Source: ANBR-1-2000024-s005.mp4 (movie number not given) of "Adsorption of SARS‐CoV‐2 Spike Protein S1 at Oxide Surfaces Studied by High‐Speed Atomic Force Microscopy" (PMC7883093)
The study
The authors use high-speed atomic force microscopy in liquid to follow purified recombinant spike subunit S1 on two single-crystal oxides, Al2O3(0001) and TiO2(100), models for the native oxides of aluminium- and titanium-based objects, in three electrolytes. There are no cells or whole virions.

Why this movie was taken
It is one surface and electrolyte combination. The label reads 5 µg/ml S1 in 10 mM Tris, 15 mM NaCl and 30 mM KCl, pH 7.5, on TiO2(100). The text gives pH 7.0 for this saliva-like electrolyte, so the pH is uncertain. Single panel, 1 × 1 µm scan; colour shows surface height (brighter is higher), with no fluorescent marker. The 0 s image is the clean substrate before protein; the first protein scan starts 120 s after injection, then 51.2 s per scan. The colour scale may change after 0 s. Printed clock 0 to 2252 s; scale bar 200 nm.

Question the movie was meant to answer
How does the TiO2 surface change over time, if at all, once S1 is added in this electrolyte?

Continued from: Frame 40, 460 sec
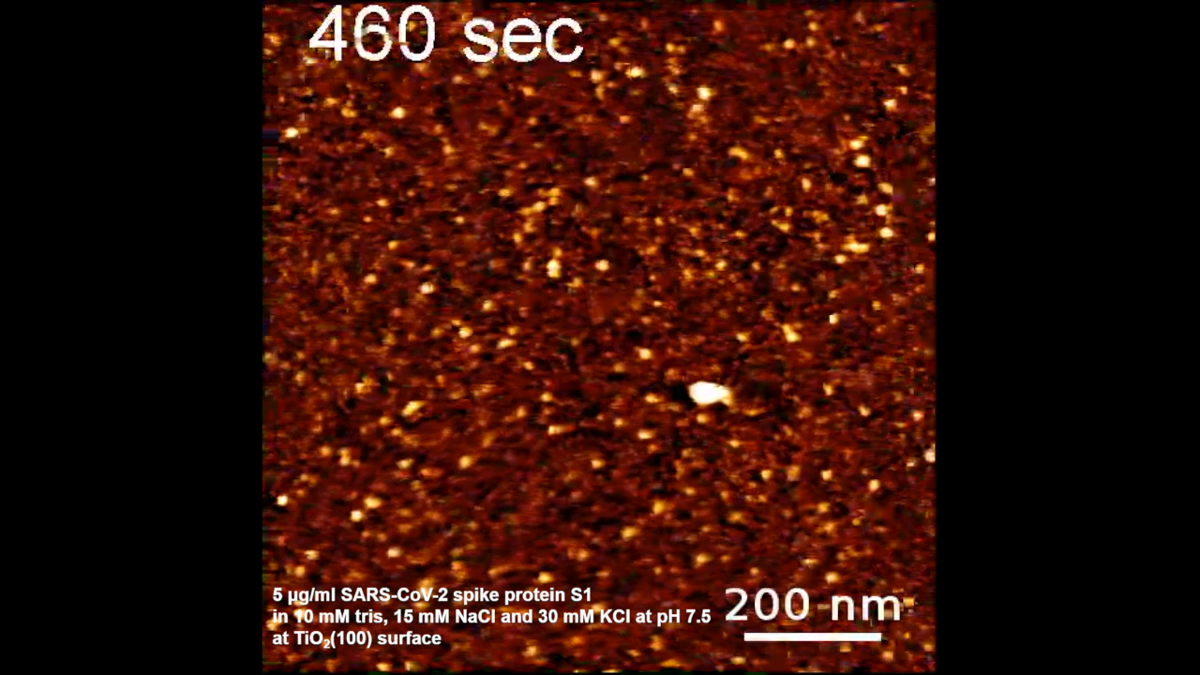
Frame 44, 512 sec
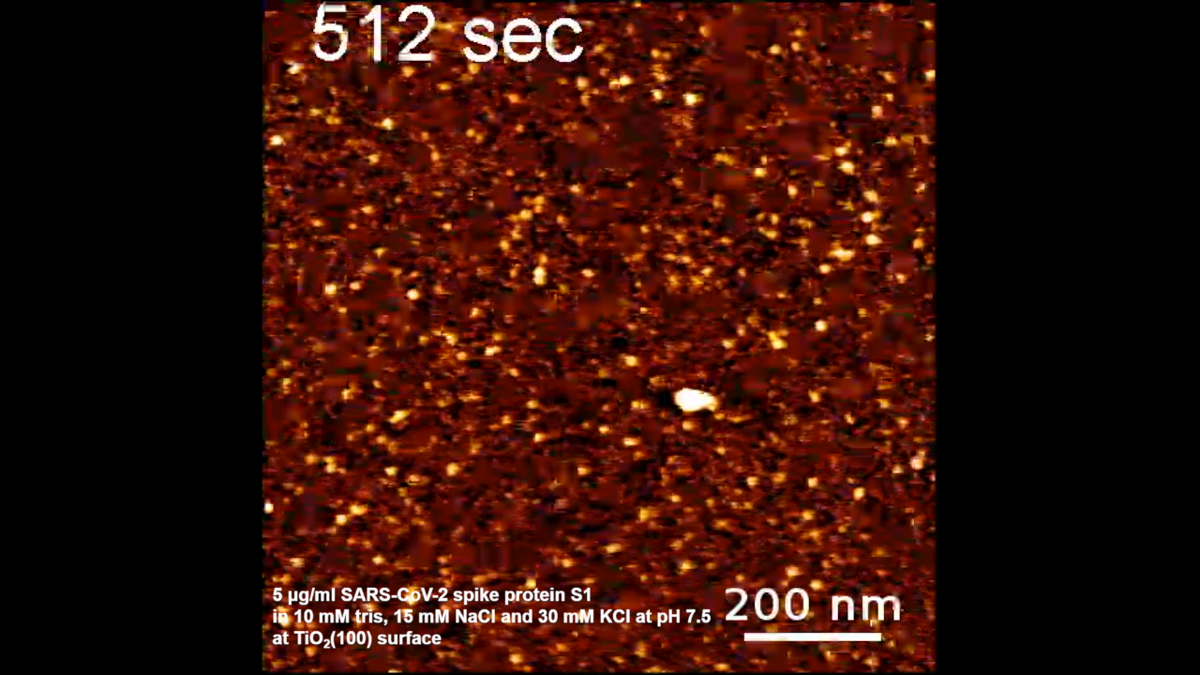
The S1 layer remains firmly held on TiO2, and the chain-end particle that appeared at 460 s has now lasted a full scan. It keeps its spacing from its neighbours through a shared drift of about 25 nm, which favours stable attachment over a passing or tip-dragged object. The other addition also persists beside its older neighbour.

The particle that looked sharply cut is rounded and whole again at its expected site, supporting a tip or tracking disturbance rather than protein loss.

Two more compact particles, each roughly 15–20 nm wide, now stand where no comparable particle stood before. They lie far apart and each has an older grain nearby. They are probably newly adsorbed S1 molecules or small clusters, with their stability untested.

The largest aggregate stays elongated without growing. Fine grains are crisper again, although compression smooths patches between them. Slow, local additions still fit best; coverage has not clearly risen.

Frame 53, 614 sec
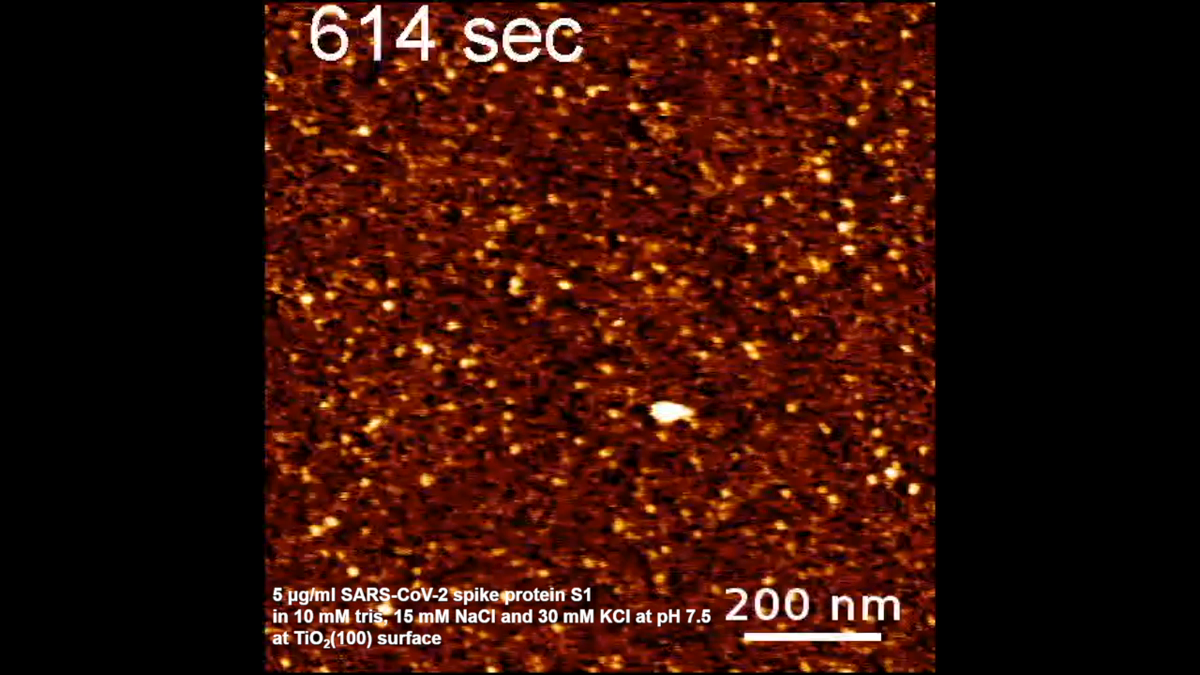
The S1 layer remains anchored over two more scans, with local turnover but no net accumulation. The largest aggregate, the hook-shaped cluster and most mid-sized particles keep their spacing through a shared drift of about 40 nm. The chain-end particle first seen at 460 s is still in place, strengthening the case for stable binding, and both particles I called new at 512 s survive too.

A further compact grain has appeared by 614 s, about 200 nm from the largest aggregate, where nothing tall stood before; one scan leaves its stability untested. Other protein looks less secure. A grain at a similar distance weakened midway and is now only a faint spot, suggesting partial loss, spreading or tip disturbance. Near the border, a grain that probably arrived during this interval already looks streaked, as expected for loose attachment.

The fine grains are sharp again between the taller particles. The smooth patches at 512 s, partly from compression, had hidden them, so this is recovered detail rather than sudden adsorption. Compared with the equally sharp picture at 409 s, distinct tall grains are fewer, about 540 against 680 per square micrometre. Some S1 may be flattening or leaving, gaps may be filling, or the tip may be blunting. Slow exchange around a firmly bound majority fits best.

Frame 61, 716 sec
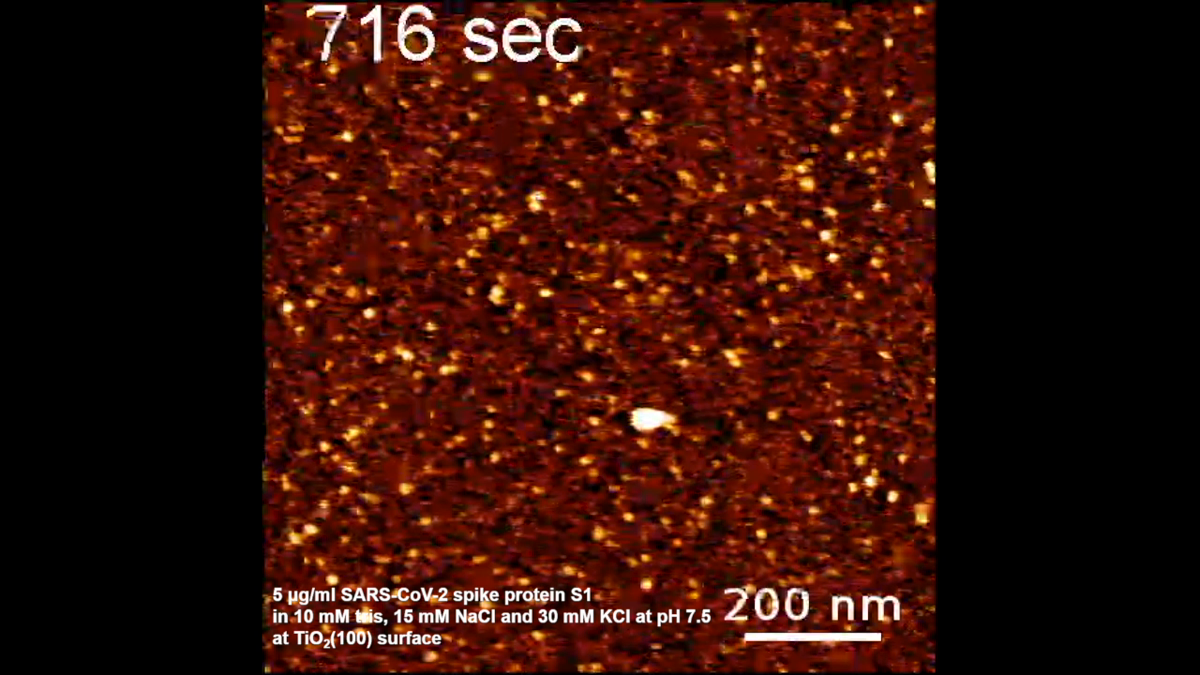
The S1 layer is still anchored after two more scans and has probably made three local gains. The largest aggregate, the chain-end particle and most mid-sized particles keep their spacing through a shared drift of about 30 nm.

Near the border, a compact particle roughly 15–20 nm wide arose where nothing comparable stood at 614 s, and it has lasted a second scan, favouring an attached S1 molecule or small cluster. Separately, a weak grain beyond the hook-shaped cluster has become a tall particle only in the latest scan. S1 binding beside or on top of adsorbed protein would explain that, but so would tip-moved material, since a short-lived streak appeared about 40 nm away one scan earlier and did not persist. A third, smaller grain also appears only in the latest scan, about 360 nm from the largest aggregate, on a patch that had held nothing tall, so its hold on the oxide is untested.

Two tall objects at the border drifted into view and are not arrivals. Sparse additions continue without a clear rise in coverage, as expected if rapid early binding left few accessible sites.

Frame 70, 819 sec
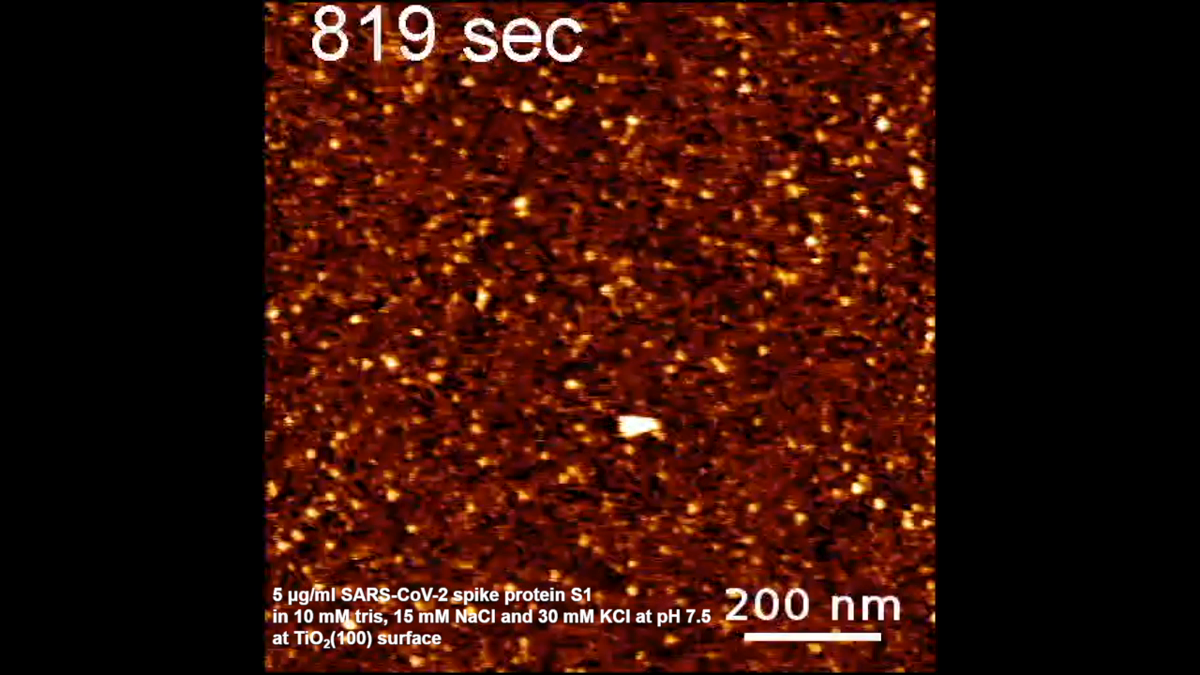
The S1 layer remains anchored to TiO2 and has probably gained two small grains, with no visible rise in coverage. The largest aggregate, the chain-end particle and most mid-sized particles keep their relative positions through a shared drift of roughly 20–25 nm. The chain-end particle has now lasted about six minutes since it first appeared, so its attachment is durable on this timescale.

Both new grains appeared by 768 s and are still present at 819 s. One stands alone, about 270 nm from the largest aggregate; the other joined two established grains about 130 nm from it, where adsorbed protein may have helped hold it. S1 molecules or small clusters landing from solution would explain both.

Between the largest aggregate and the upper edge, one multi-lobed cluster has become more compact and another narrower, both mainly in the latest scan. Because the video apparently refreshes its whole picture at that scan, many outlines change together, the aggregate's included, so S1 rearranging within these clusters is not established.

One border object that drifted into view by 716 s now resolves into a few grains, suggesting a loose cluster, though its earlier outline was limited by the edge. The sharper fine grains and dark gaps likewise reflect recovered image detail.

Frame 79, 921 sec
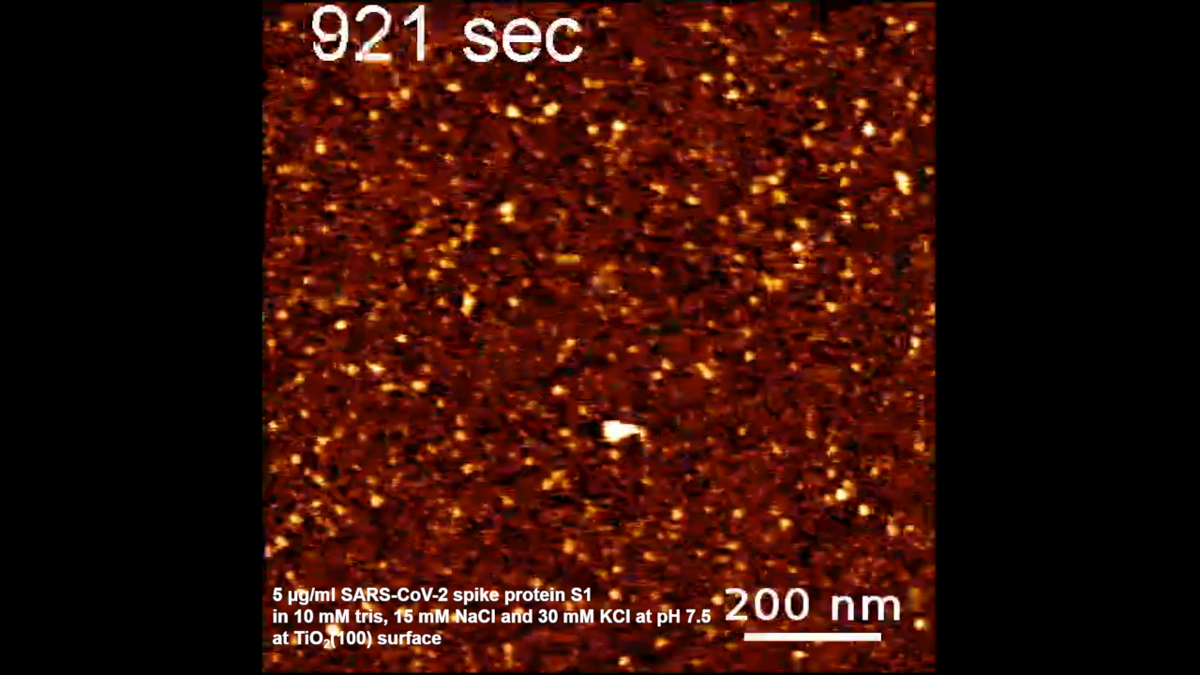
The S1 layer remains anchored to TiO2, while a few weaker sites have lost height without a visible change in overall coverage. The largest aggregate and most mid-sized particles keep their spacing through a shared drift of about 25 nm, so the firmly bound population still dominates.

The clearest loss is the grain that appeared by 716 s about 360 nm from the largest aggregate. It held for three scans, then was gone by 870 s, leaving its site as low as before while its neighbours stayed. Desorption or removal by the tip would both fit, and either shows that some S1 binds only for minutes. About 200 nm from the aggregate, a small cluster with a clear peak at 819 s faded midway and is now a low, diffuse patch. Its protein may have partly left, spread on the oxide or been flattened by the tip; height alone cannot separate these. Nearby, a rounded grain has become a flat bar roughly 30 nm long, aligned with the scan lines over two scans. That points to loosely held protein nudged during imaging rather than growth.

The largest aggregate became rounder midway and now tapers to a spur again, without growing, so lasting rearrangement of its outline at 819 s is not supported.

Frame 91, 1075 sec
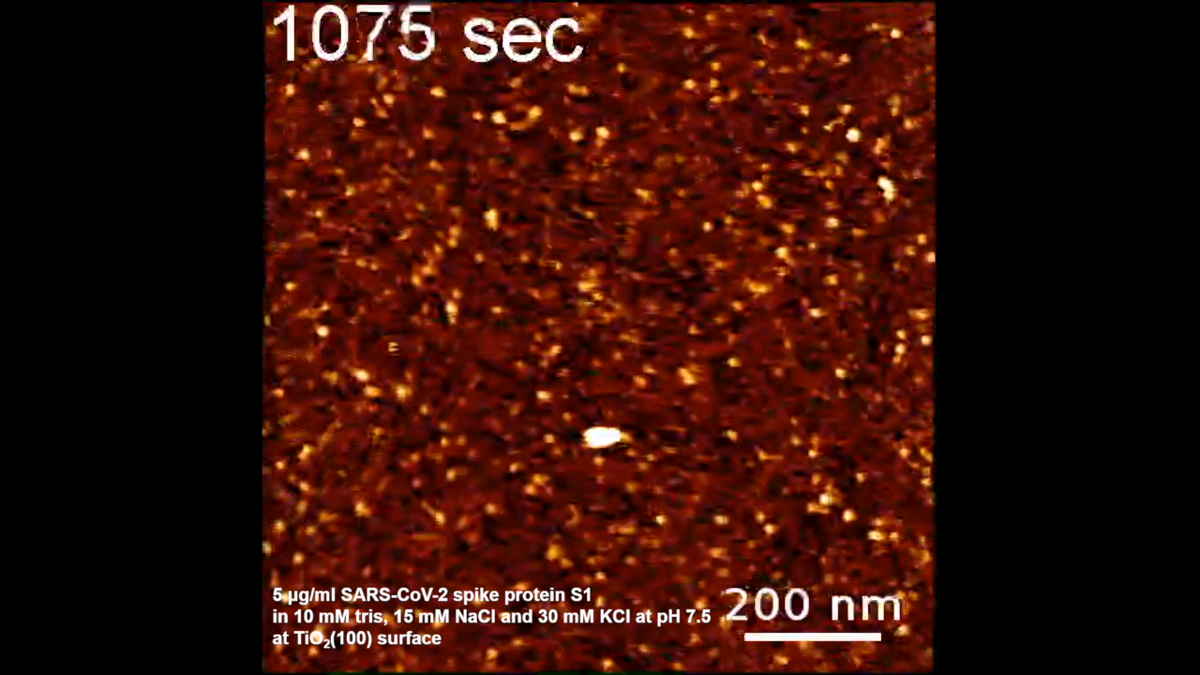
The S1 layer stays anchored to TiO2, with its tall particles keeping their spacing through a shared drift of roughly 25 nm. At 1024 s many outlines changed together and the fine layer took on thin, curved relief. The video apparently refreshes its full picture at that scan, so this says nothing about protein reorganising. The largest aggregate ends as a smooth oval, still about 54 nm long.

Other changes are local. The peak that faded by 921 s has not come back: raised grains now visible there lie about 15–25 nm to one side, so its protein was probably lost or flattened. A particle that landed at 512 s dropped at 973 s and is gone by 1024 s, ending about eight minutes of attachment. The flat bar is no longer clearly recognisable, consistent with loosely held protein being displaced or redistributed. One established grain is now broken into streaks, another sign of weak attachment.

A curved ridge, roughly 50 nm across, now links two long-standing particles. Both scans showing it derive from one refreshed picture, so they do not independently establish that S1 has bound between them. Coverage has not risen; distinct tall grains number about 450 per square micrometre in the sharp 1024 s picture, against about 530 at 819 s.

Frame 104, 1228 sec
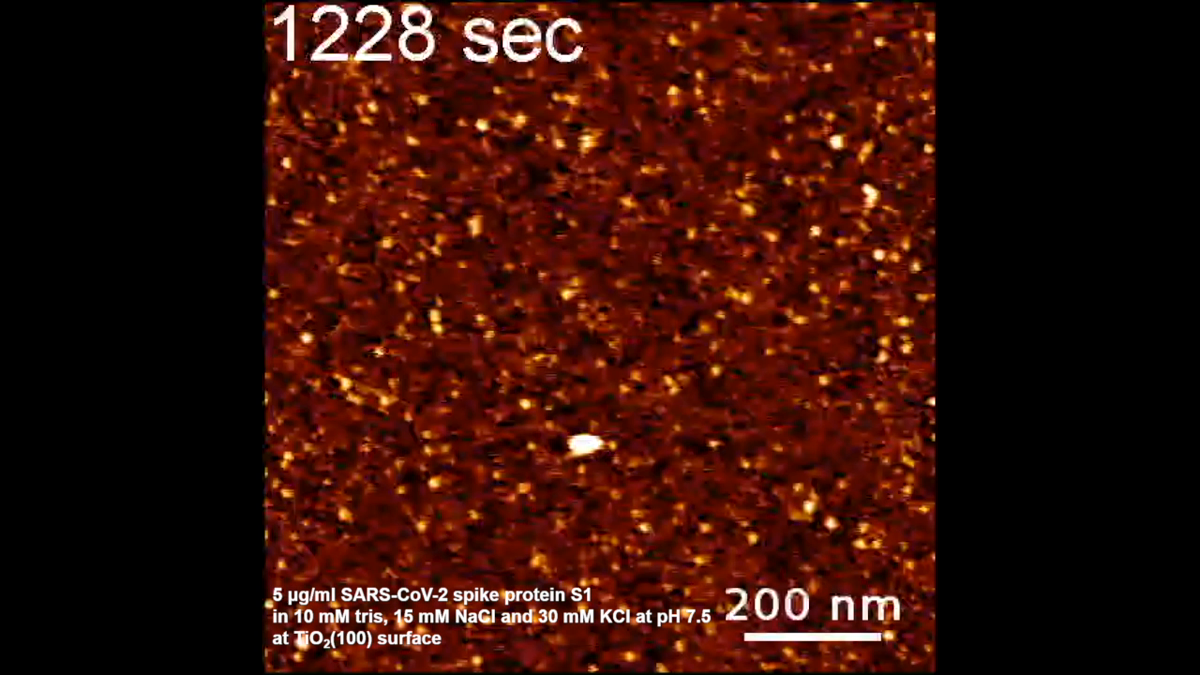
The S1 layer remains largely anchored to TiO2, but one long-held particle has been lost while two small ones were probably added. Most mid-sized particles keep their spacing through a shared drift of nearly 30 nm.

In the short chain about 380 nm from the largest aggregate, a tall particle that had stayed in place for some 14 minutes is missing at 1228 s. Its site has fallen to background while the chain-end particle and a flanking cluster remain. Desorption, or removal by the tip, is more likely than a contact change that would spare its neighbours, so long residence does not guarantee permanent binding.

About 30 nm from an existing grain, between the largest aggregate and the upper edge, a smaller grain appeared by 1177 s and was still there in the latest scan, favouring an attached S1 molecule or small cluster. A second particle, roughly 20 nm wide, stands out only in the latest scan near the border, so its stability is untested.

The fine texture changed broadly at 1228 s and the curved ridge faded, but the video apparently refreshes its picture at that scan. An S1 bridge is therefore unsupported. The largest aggregate regained its tapered spur, then became blunt again and has shortened to about 46 nm. The streaked grain persists, so it is weakly held but not lost.

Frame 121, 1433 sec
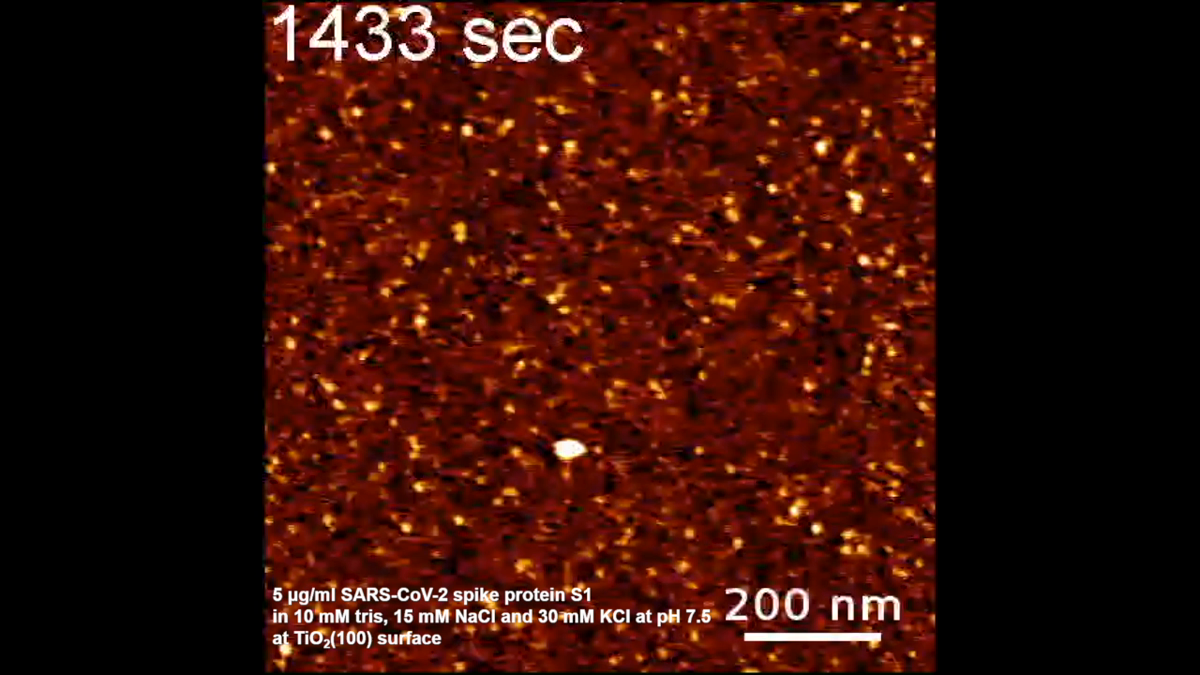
The S1 layer is still mostly anchored to TiO2, but its largest aggregate has visibly shortened some 24 minutes into the scans. It measures about 40 nm along its long axis, down from 46 nm at 1228 s, and has lost its tapered end, while its width has hardly changed. Small fragments stood at the shrinking end at 1280 s and a separate grain remains there. Detachment of a loosely joined unit would explain this better than general tip blunting, which should widen the outline, although removal by the tip is possible.

The paired particles about 350 nm from the aggregate and most mid-sized particles keep their spacing through a shared drift of roughly 20–25 nm. This supports strong multi-point binding at those sites. By 1382 s two grains appeared beside older ones, both about 360 nm from the aggregate, and both are present at 1433 s.

The finer layer looked almost frozen until 1382 s, then changed everywhere at once. The video apparently carries texture between full pictures, so neither the stillness nor the jump reports S1 behaviour. In the latest scan the ridges joining the group of established grains have gone while the grains remain, so they were probably not protein bridges.

A two-unit stack now shows mainly one compact grain, and a small grain about 190 nm from the largest aggregate is newly distinct; one scan cannot confirm either. Coverage has not risen.

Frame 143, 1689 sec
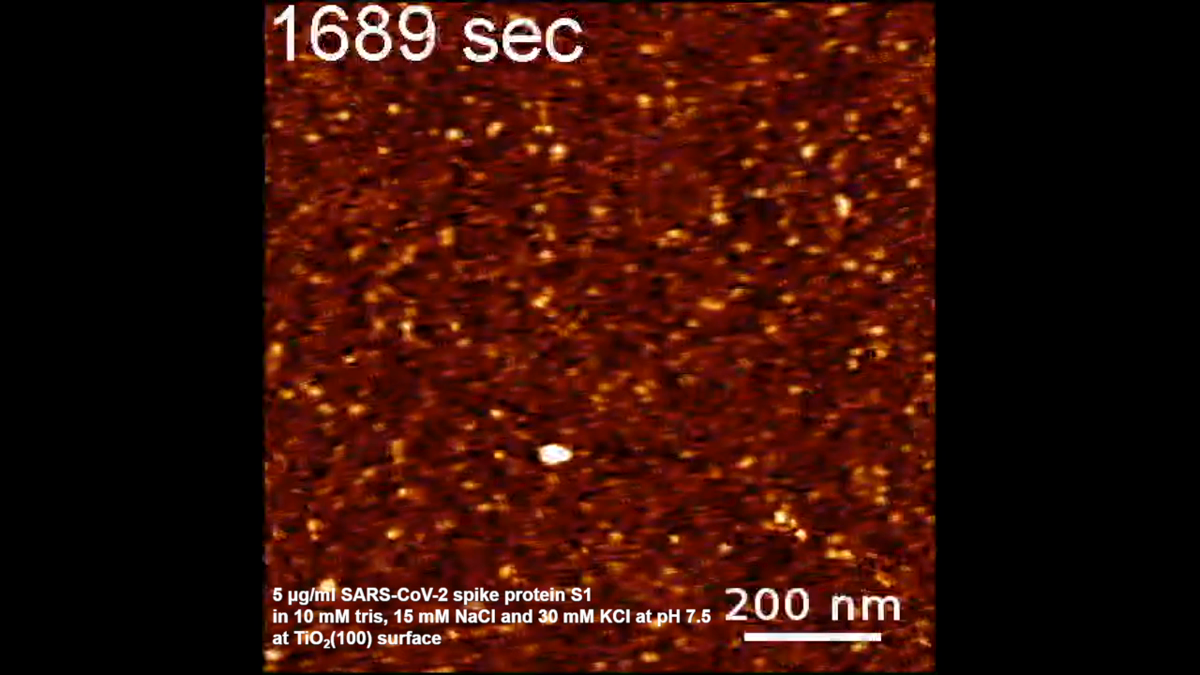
The S1 layer remains anchored to TiO2, with two probable additions and no visible rise in coverage. The largest aggregate and most established mid-sized particles keep their arrangement through a shared drift of roughly 20 nm, again favouring lasting attachment over surface diffusion. The aggregate stays near 42 nm long.

Nearly 400 nm from that aggregate, a compact particle about 25 nm wide appeared by 1484 s and is still present. Drift did not bring it into view, so an S1 cluster probably landed there, although the caption partly hides it and tip-moved material remains possible. A second compact particle, about 300 nm from the aggregate, stands out from 1638 s where the surface was low at 1433 s, and it is still there at 1689 s. S1 landing near an older grain would explain it. By contrast, the small grain I called newly distinct at 1433 s is now only a weak patch, so stable binding there is unsupported.

Thin ridges appeared among established grains at 1638 s just as a faint tail below the aggregate vanished. The video apparently refreshes its picture at that scan, so these joint changes do not show new protein bridges. The softer grains at 1689 s likewise do not establish desorption.

